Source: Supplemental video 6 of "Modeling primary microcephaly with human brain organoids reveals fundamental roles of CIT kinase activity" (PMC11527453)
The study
CIT encodes a kinase (CIT-K) found at the contractile ring and midbody of dividing cells. The authors compare kinase-inactive and frameshift variants of CIT in mice and in human forebrain organoids, to ask what its catalytic and scaffolding functions do in brain development.

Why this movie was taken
It is part of the live imaging of neural progenitor divisions in 3D tissue. It shows a day-35 dorsal forebrain organoid, homozygous for a CIT frameshift deletion (CIT FS/FS, made by CRISPR in H9 human embryonic stem cells), grown in Matrigel in a microfabricated compartment. The organoids contain neural rosettes, in which apical progenitors are arranged around a central lumen. Lifeact-GFP (green) labels actin; H2B-mCherry (red) labels nuclei and chromosomes. Single panel, spinning-disk confocal. The printed clock runs from 00:00 to 15:50, taken as hours:minutes; the paper gives 5 to 10 min intervals over 8 to 16 h. No scale bar is visible.

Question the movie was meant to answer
How do progenitor cells in a rosette of this genotype go through division, where in the rosette, and with what outcome?

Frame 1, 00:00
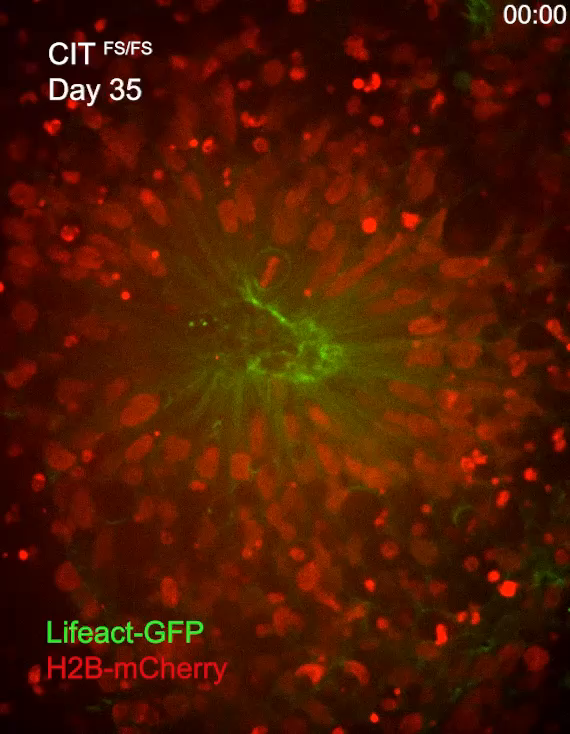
The rosette is a small neural-tube-like epithelium. Its apical progenitors contact a shared lumen, where Lifeact marks the actin-rich apical surface and junctions, and their processes fan outward as faint radial streaks. Most nuclei lie away from the lumen and are stretched along these processes, as expected for a pseudostratified tissue. In such epithelia, nuclei move basally and back during the cell cycle and divide at the apical surface, so the daughters can keep their lumenal contact.

One progenitor is already in mitosis beside the lumen: it has rounded up within a thin actin cortex, and its chromosomes form a compact, metaphase-like bar. The plate stands roughly perpendicular to the nearby apical surface, so if the orientation holds, the daughters should separate side by side along it. Polarity and mitotic entry therefore appear intact here without normal CIT. The test comes later, because CIT-K normally organizes the midbody, and its loss in other systems causes failed cytokinesis and binucleate cells.

Outside the rosette, many small, dense, rounded or fragmented H2B bodies are probably pyknotic nuclei of dying cells. A single frame cannot show whether failed division, p53-dependent death or ordinary organoid stress produced them.

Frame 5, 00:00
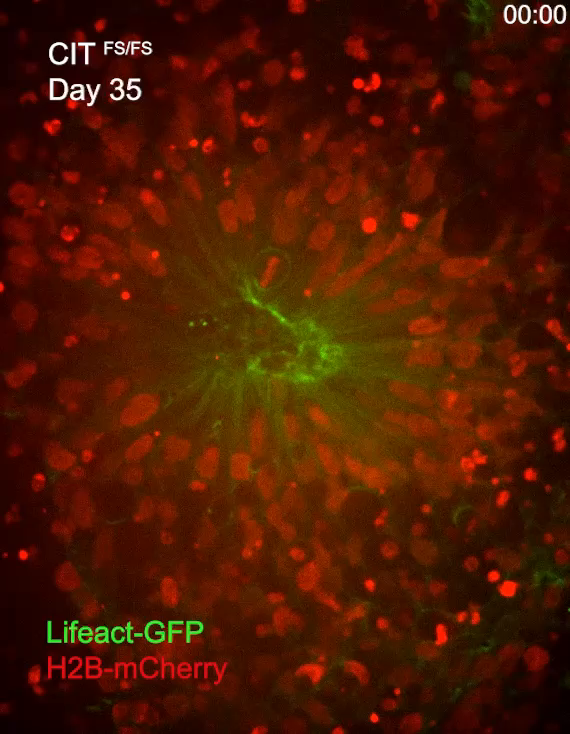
The rosette has not moved on: the clock still reads 00:00, so this is the same time point held on screen and no biological time has passed. The apical progenitor therefore keeps its metaphase-like plate inside its rounded actin cortex, and the neighbouring nuclei and the dense H2B bodies are unchanged. This stillness should not be read as a metaphase delay or spindle checkpoint arrest, nor as evidence that the dense bodies are inert. How long this cell stays in metaphase, whether its plate keeps its orientation, and whether its daughters separate can only be judged once the clock advances.

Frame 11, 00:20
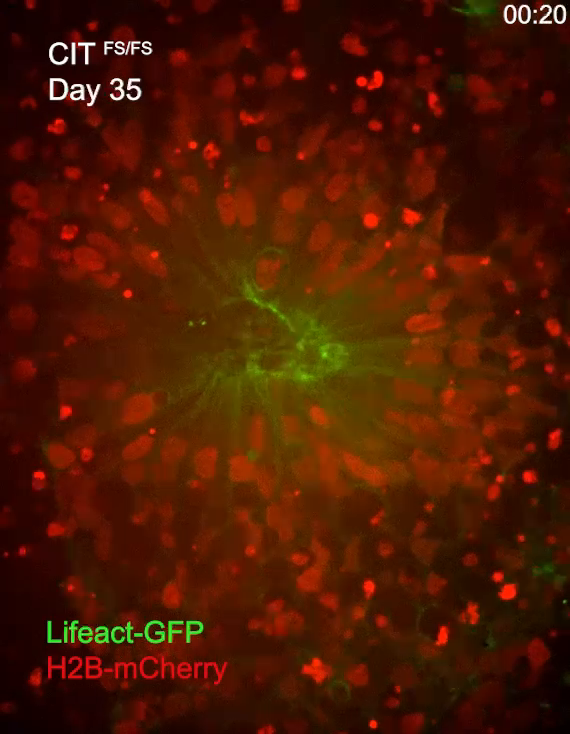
The apical progenitor is still in mitosis and has not begun cytokinesis. Its chromosomes hold a narrow plate through 00:10, then by 00:20 form a broader, fainter, notched mass, while the Lifeact cortex stays round with no furrow. The spindle has probably rotated or tipped, turning the plate partly face-on; plates in neural progenitors often rock before anaphase. Early anaphase seen obliquely is the alternative, because two separated chromosome sets are not clear. The side-by-side division I inferred from the first plate is therefore less certain. The intact round cortex shows that mitotic rounding holds, but CIT-K's main role, at the furrow and midbody, is still untested.

Outside the rosette, many dense H2B bodies persist. Near its basal outskirts, a crescent-shaped chromatin mass gives way by 00:10 to a lobed cluster, consistent with apoptotic condensation and fragmentation, although a focal shift could contribute. Nothing links these bodies to failed division yet.

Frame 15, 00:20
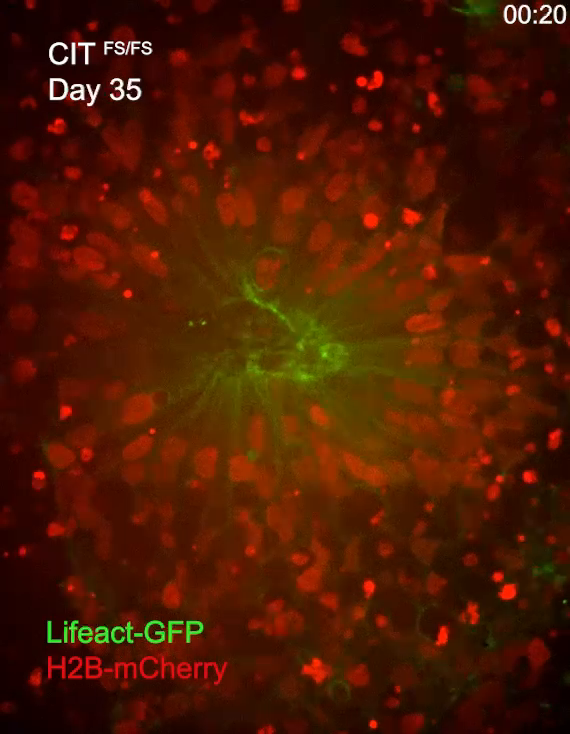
The rosette has not advanced: the clock still reads 00:20, so no biological time has passed. The apical progenitor keeps the same broad, notched chromosome mass inside an unfurrowed Lifeact cortex. This stillness is not evidence of a mitotic delay, and it cannot separate a tipped metaphase plate from early anaphase seen obliquely.

The next time point should help. A tipped plate could swing back to a narrow bar, whereas anaphase should give two separating chromatin masses and then an equatorial furrow. In other systems, cells lacking CIT-K often furrow and fail later, at the midbody, so a normal-looking furrow here would not by itself show that cytokinesis succeeds. The daughters would need to be followed until they either stay apart or merge again into one binucleate cell.

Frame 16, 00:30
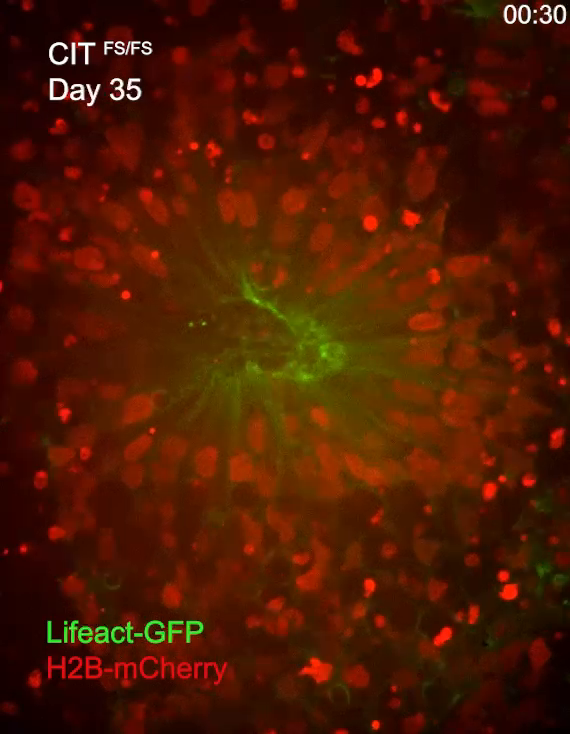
The apical progenitor has entered anaphase: between 00:20 and 00:30 its single chromatin mass has become two separate H2B masses with a clear gap between them. Both lie beside the lumen, and the line joining them runs roughly parallel to the nearby apical surface. This supports the side-by-side division inferred from the first plate, so any spindle tipping did not prevent a largely planar separation. The notched mass at 00:20 was therefore either a tilted plate shortly before anaphase or its very beginning.

The basal arc of the rounded Lifeact cortex has faded, while a short apical arc remains next to the lumenal actin. In other neural progenitors the furrow usually ingresses from the basal side toward the apical side, so the cortex may be starting to reshape, but no furrow is resolved and a focal shift could also hide the arc. Chromosome segregation has thus begun without normal CIT; abscission is still untested. The dense H2B bodies farther out largely persist.

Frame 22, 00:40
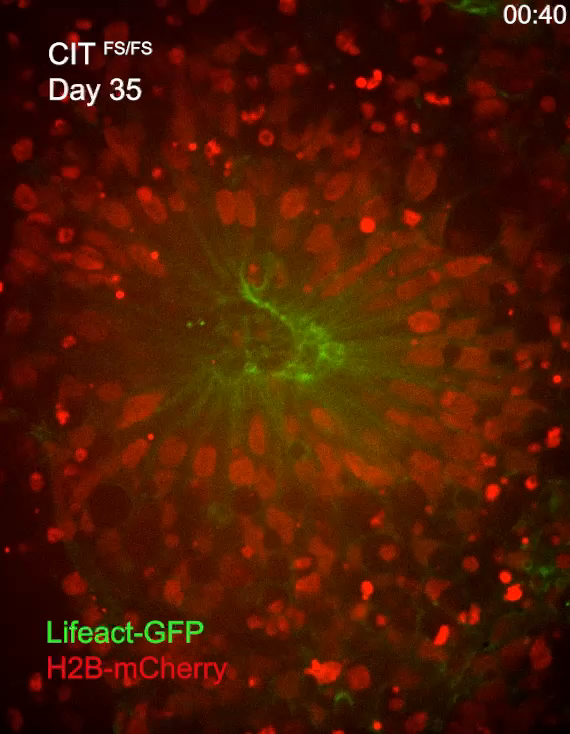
The dividing progenitor has moved from anaphase into cytokinesis. Lifeact now forms a continuous curved boundary between the two H2B masses, where nothing was resolved at 00:30, and it meets the lumenal actin. One mass sits inside the Lifeact cup this makes against the lumen; the sister mass persists on the other side of the boundary, dimmer and drawn out. An actin boundary between separated chromosome sets is what an ingressed furrow or a new daughter–daughter interface produces, so actomyosin is recruited between the sets without normal CIT.

In neural stem cells the furrow ingresses from basal to apical and leaves the intercellular bridge at the apical membrane (PMC9603694). A boundary that already reaches the lumenal actin therefore fits a well-advanced furrow. The sister's dimness is probably a matter of depth, since nuclei across the rosette also change sharpness. No midbody is resolved, so abscission, the step at which CIT-K mainly acts in other systems, cannot be judged yet. Most dense H2B bodies outside the rosette persist.

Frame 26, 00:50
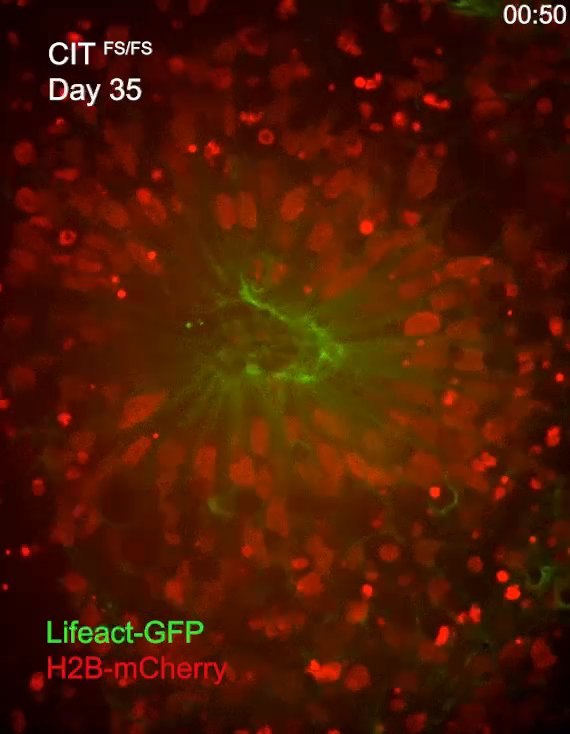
The dividing progenitor has probably reached telophase or early G1. Two H2B masses now lie side by side just basal to the lumenal actin, one on each side of the Lifeact boundary that formed at 00:40. That boundary is fainter but still there: a short arc remains at the lumen and a weak band runs basally between the two masses. Both sister sets are thus present 20 min after anaphase, with an actin-lined interface between them, which fits two daughters better than one binucleate cell. It does not show that the bridge joining them has been cut, and a furrow that later regresses would look the same at this stage.

At the rosette's basal edge, a dense H2B body now lies beside a Lifeact-rich crescent, where a dark, faintly outlined round profile lay before. This could be a dying cell contracting or a neighbour extruding or engulfing it, though a focal shift may simply have revealed both. The apical actin belt remains intact.

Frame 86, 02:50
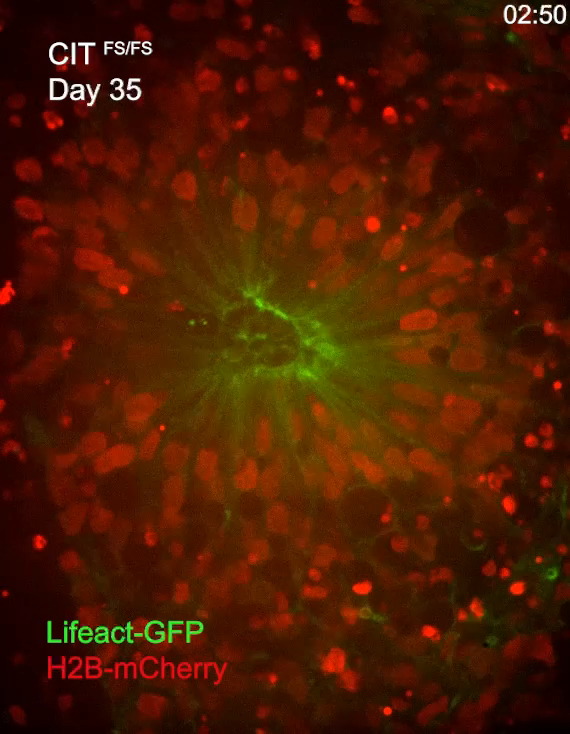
The first progenitor's division holds and one of its daughters re-enters interphase. The Lifeact boundary between the sister sets stays visible from 00:50 to about 01:40 and outlines a narrow daughter still attached at the lumen. That daughter's H2B fades from the plane by 01:10. The other daughter's nucleus can be followed: it stretches and moves basally by roughly three-quarters of a mitotic cell's width between 00:30 and 01:40, then merges into the crowd of nuclei by about 02:10. This fits the basal nuclear movement of G1 in other neuroepithelia. Its H2B signal is about 60% of the metaphase plate's, closer to one chromosome set than two, though one optical plane is a weak test. Regression of the furrow is therefore not seen, but abscission is not shown either.

A second rounded cell appears on the open side of the lumen. From 01:50 to 02:20 it holds a compact, bent and then bar-like chromatin mass within a faint round Lifeact outline, and it fades by 02:40. It is probably another apical mitosis, but no separating sets are resolved and a dying cell remains possible.

Outside, dense H2B bodies largely persist. The Lifeact crescent at the basal edge curves most of the way around its dense body at 01:00, and both are gone by 01:10, so engulfment or extrusion remains unproven. Round cavities lacking both markers are clearer, partly through focal drift.

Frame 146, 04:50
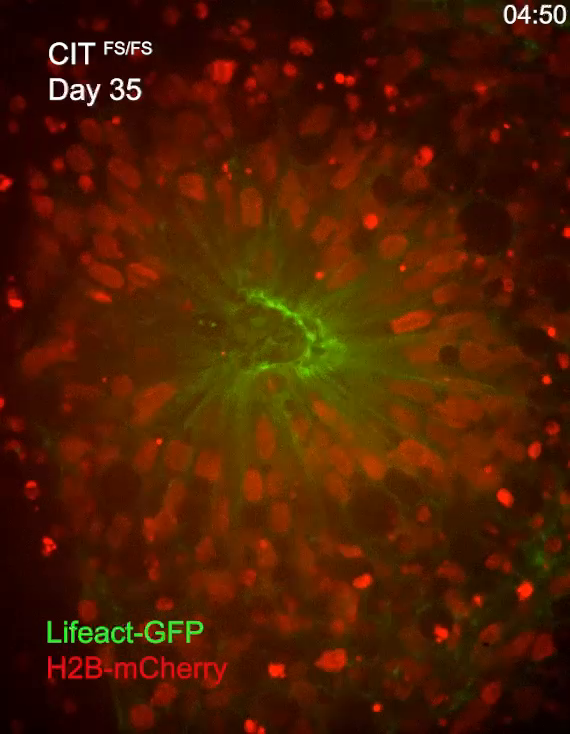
Another apical progenitor goes through mitosis at the lumen. By 03:10 it has rounded inside a Lifeact cortex, with a plate that stands steeply to the apical surface until 03:30, tips at 03:40 and lies nearly parallel to that surface by 03:50, so the spindle has probably rotated. At 04:10 a diffuse H2B mass fills the centre. At 04:20 a narrow bar lies at the basal side of the still-round cortex, with only diffuse signal toward the lumen; it shortens by 04:30 and is gone by 04:50. The bar could be one anaphase set carried to the basal pole with its apical sister out of focus, which would leave one daughter more basal, unlike the first, largely planar division. A drifting or tilted plate would look similar, and no furrow or second set is resolved, so the outcome is open. The cell stays round for at least 80 min. The arrowed wild-type progenitor in the companion movie took about 90–100 min from condensation to separation, so this is no evidence of arrest.

On the opposite side of the lumen, compact, bar-like chromatin appears in a round, Lifeact-poor profile at 04:10–04:30 and becomes a small mass in a smaller profile by 04:50. This is a possible further mitosis, though a dying cell would fit too.

Farther out, two neighbouring nuclei overlap at 03:50 and then resolve apart, as expected in a crowded epithelium. The apical belt persists.

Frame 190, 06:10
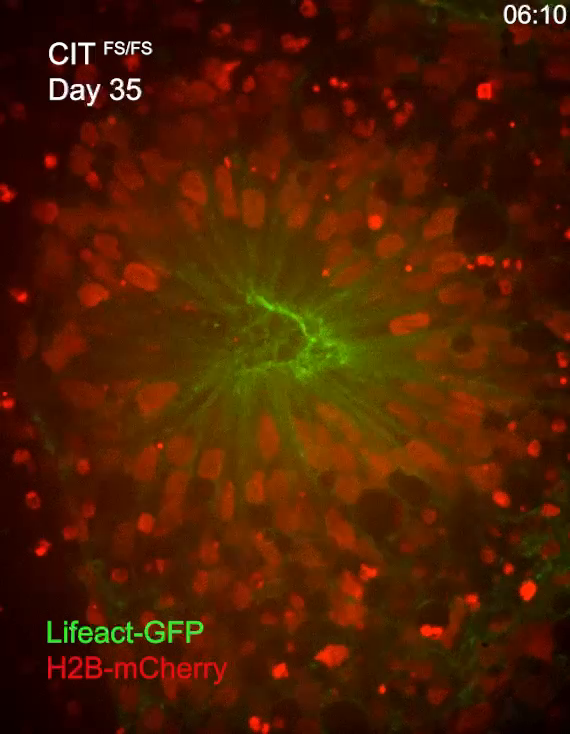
The rosette mostly settles back into interphase. Beside the lumen, the small compact chromatin mass left from 04:10 stays in its reduced round profile until about 05:10 and then fades. It could be one daughter's condensed set, or the remains of a dying cell, and no sister is visible. After that no rounded cortex, plate or anaphase is resolved. The earlier progenitor whose plate turned leaves no identifiable daughters either, so its outcome stays open. The Lifeact belt persists, thinning along one side, so the apical junctions appear to hold. Away from the lumen, nuclei shift modestly along the radial processes, which fits slow interkinetic movement, although slight focal drift could also reveal them.

Outside the rosette, the clearest change is in dying cells. A dense H2B body beside a round cavity goes from compact to two-lobed between about 05:20 and 05:40, then stays that way. It lies far from the lumen, without a rounded actin cortex or increasing separation of its lobes, so apoptotic fragmentation is likelier than anaphase. Lifeact briefly strengthens nearby at 05:40 to 06:00, perhaps from a blebbing cell or a neighbour handling debris, but engulfment is not shown.

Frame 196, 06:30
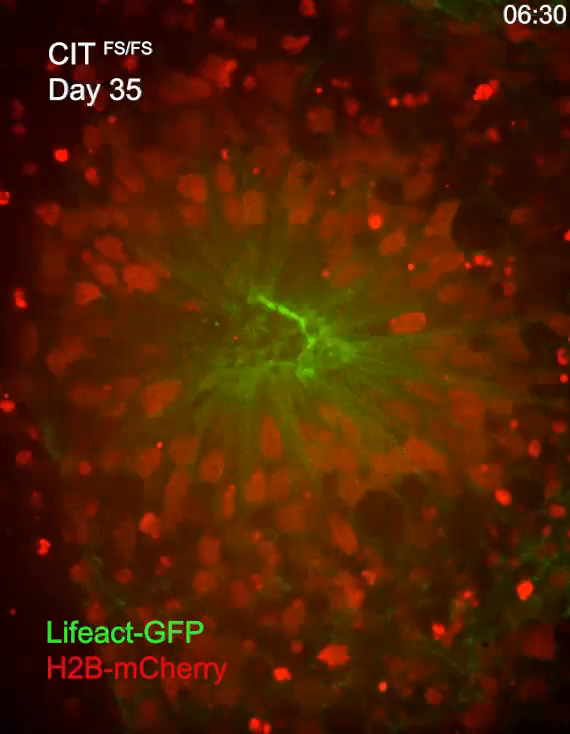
The rosette probably changed little over these 20 minutes. At 06:20 the lumen and nearly all nuclei are replaced at once by a different set, and the familiar apical belt is back at 06:30, so this is a jump in imaging depth rather than tissue remodelling.

That other depth is still informative. Nuclei crowd close around a small, broken patch of apical actin, consistent with a cut near the end of the lumen. One compact, irregular H2B mass lies near this apical zone; it could be a mitotic progenitor or a condensing dead nucleus, because no plate or rounded cortex is clear. Farther out, a Lifeact arc borders one round cavity, suggesting that at least this space is lined by cell cortex.

Back in the original plane, no mitosis is resolved at the lumen. The two-lobed dense body now appears as one smaller spot, which fits continued fragmentation, but a slightly different depth could hide a lobe.

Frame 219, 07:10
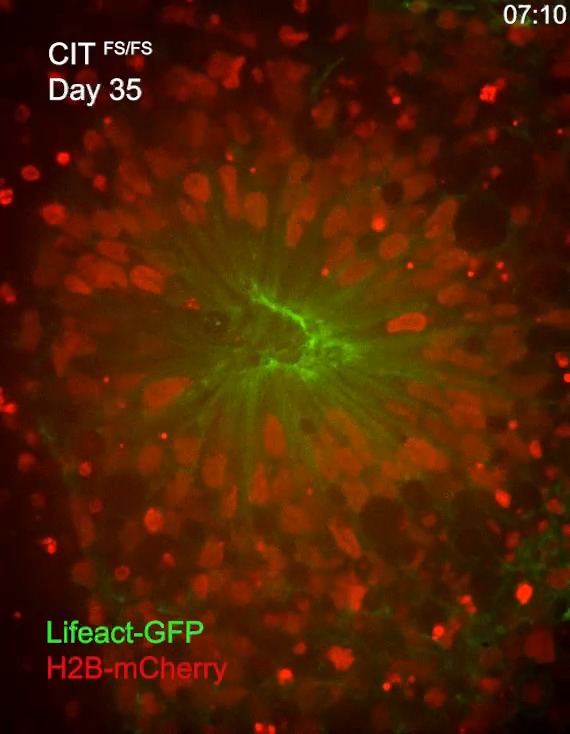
The rosette remains mostly in interphase: over these 40 minutes no progenitor shows a rounded cortex, plate or anaphase at the lumen, so there is no new test of cytokinesis. The nuclei stay stretched along the radial processes and shift only slightly. Part of the Lifeact belt looks more frayed by 07:10, and dark gaps beside the lumen are clearer. Nuclei across the tissue sharpen too, so a small change in depth explains this better than junction loss.

Cell death may reach the apical zone. A faint H2B patch near the lumen resolves by 07:00 into a small cluster of granules with no actin cortex around it, more like apoptotic debris than a mitotic figure. It could come from a dying progenitor or from debris carried there. At the outskirts, one body shows ring-like chromatin and another several lobes from about 06:50. Both fit apoptotic condensation and fragmentation, although the sharper focus may simply reveal older structure. Nothing links these deaths to failed division.

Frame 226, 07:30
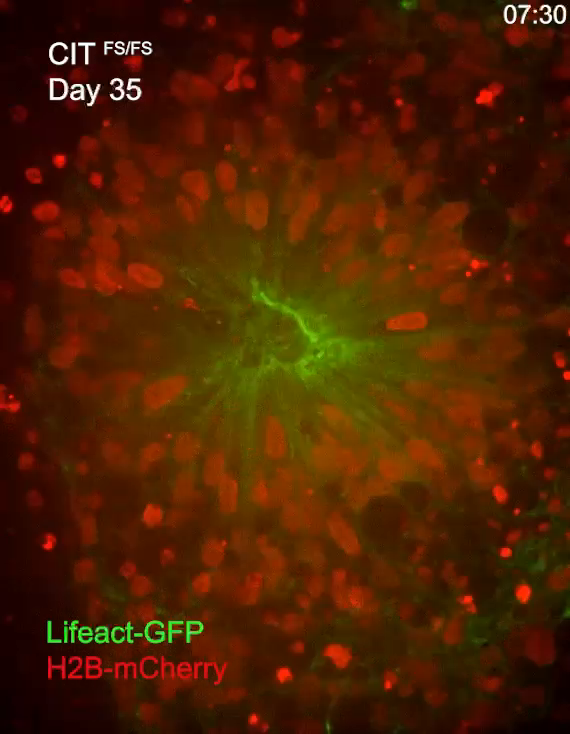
The rosette stays in interphase, with no rounded cortex, plate or anaphase at the lumen, so cytokinesis gets no new test. At 07:20 the whole set of nuclei changes and then returns, another jump in imaging depth rather than remodelling. The apical belt is back at 07:30 as a smoother line on one side, supporting my view that its fraying at 07:10 did not mean junction loss.

The other depth shows apical actin as a loose mesh beside a small Lifeact-edged hollow, probably the end of the lumen with some endfeet seen face-on. Near the rosette's basal edge, a partial Lifeact ring surrounds a round cavity holding a dense H2B body. This fits a corpse inside a neighbour's phagosome, or a dying cell shrunken within its space, and suggests some cavities are sites of cell death. Uptake itself is not seen.

In the original plane, one dense body among the outer nuclei is gone and a small cluster farther out looks larger; slight depth differences could explain both.

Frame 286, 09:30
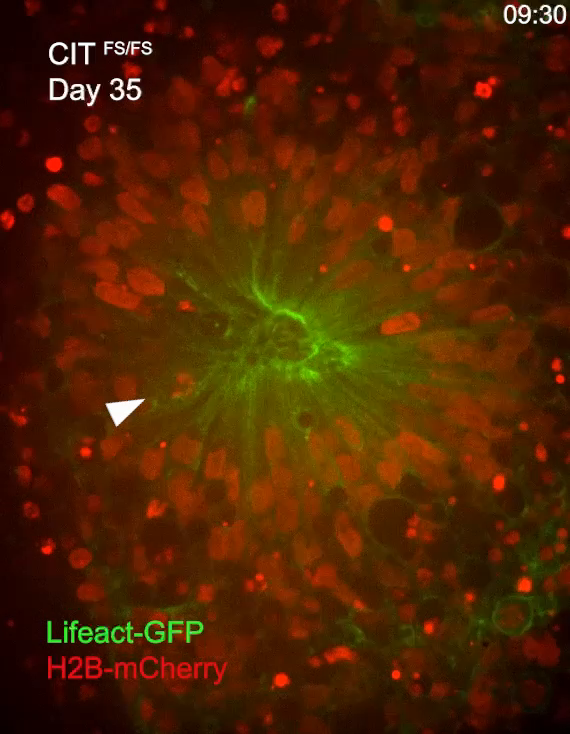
One progenitor nucleus inside the rosette is breaking its smooth interphase form, either by entering mitosis or by dying. It stays elongated along its radial process through 09:00, dims at 09:10, where the authors' arrowhead appears, and is lost from the plane at 09:20. By 09:30 small, uneven H2B clumps lie slightly nearer the lumen, with broken Lifeact alongside. That these clumps are the same nucleus is likely from their place and the arrowhead, but is not continuously seen. The speed fits chromosome condensation and nuclear envelope breakdown, but also apoptotic fragmentation. No rounded cortex, plate or separating sets are resolved, so I cannot choose yet. If it is mitosis, it has begun away from the lumen, unlike the earlier apical ones. Alignment into a plate would support division; scattering granules would support death.

The apical Lifeact belt holds. Among the outer nuclei, a dense round H2B body that has been there since the start still persists, consistent with a pyknotic cell that is cleared very slowly. At the outskirts, a Lifeact ring encloses a faint nucleus by 09:10 to 09:30, probably a rounded or swollen cell, though sharper focus may help reveal it.

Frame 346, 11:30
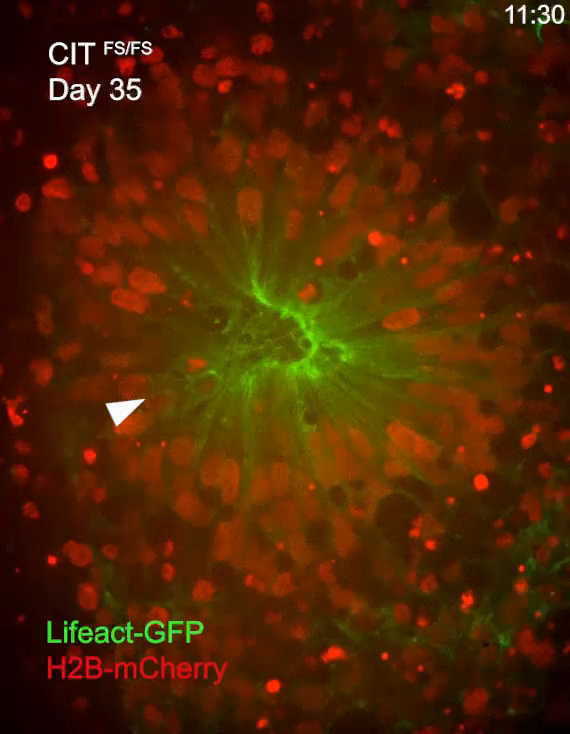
The arrowhead progenitor goes through mitosis and divides in view. Its H2B clumps gather into an irregular, ring-like mass by 09:40–09:50 inside a newly rounded Lifeact cortex, as in prometaphase, then form a plate from 10:00 to 10:50 that points roughly toward the lumen. From 10:20 a bright Lifeact focus marks the cell's apical end. At 11:00 two parallel H2B bars lie within the one cortex: this is anaphase, about 90 min after the first clumps. By 11:20–11:30 each set sits in its own Lifeact-bounded compartment, side by side, with the boundary between them running to the apical focus. The furrow has therefore ingressed between two daughters without normal CIT. The apical focus is where the intercellular bridge would be expected, since neural stem cells furrow from basal to apical (PMC9603694), but no midbody marker is present and abscission is not shown. The daughter set farther from the arrowhead's tip is already dimmer, probably because it is leaving the plane.

Across the apical belt, another progenitor is probably in mitosis. Uneven, condensed chromatin appears at 10:40, lies in a rounded profile beside the belt by 10:50, broadens at 11:20 and is compact again at 11:30, as a turning plate would. A dying cell cannot be excluded. The apical belt persists.

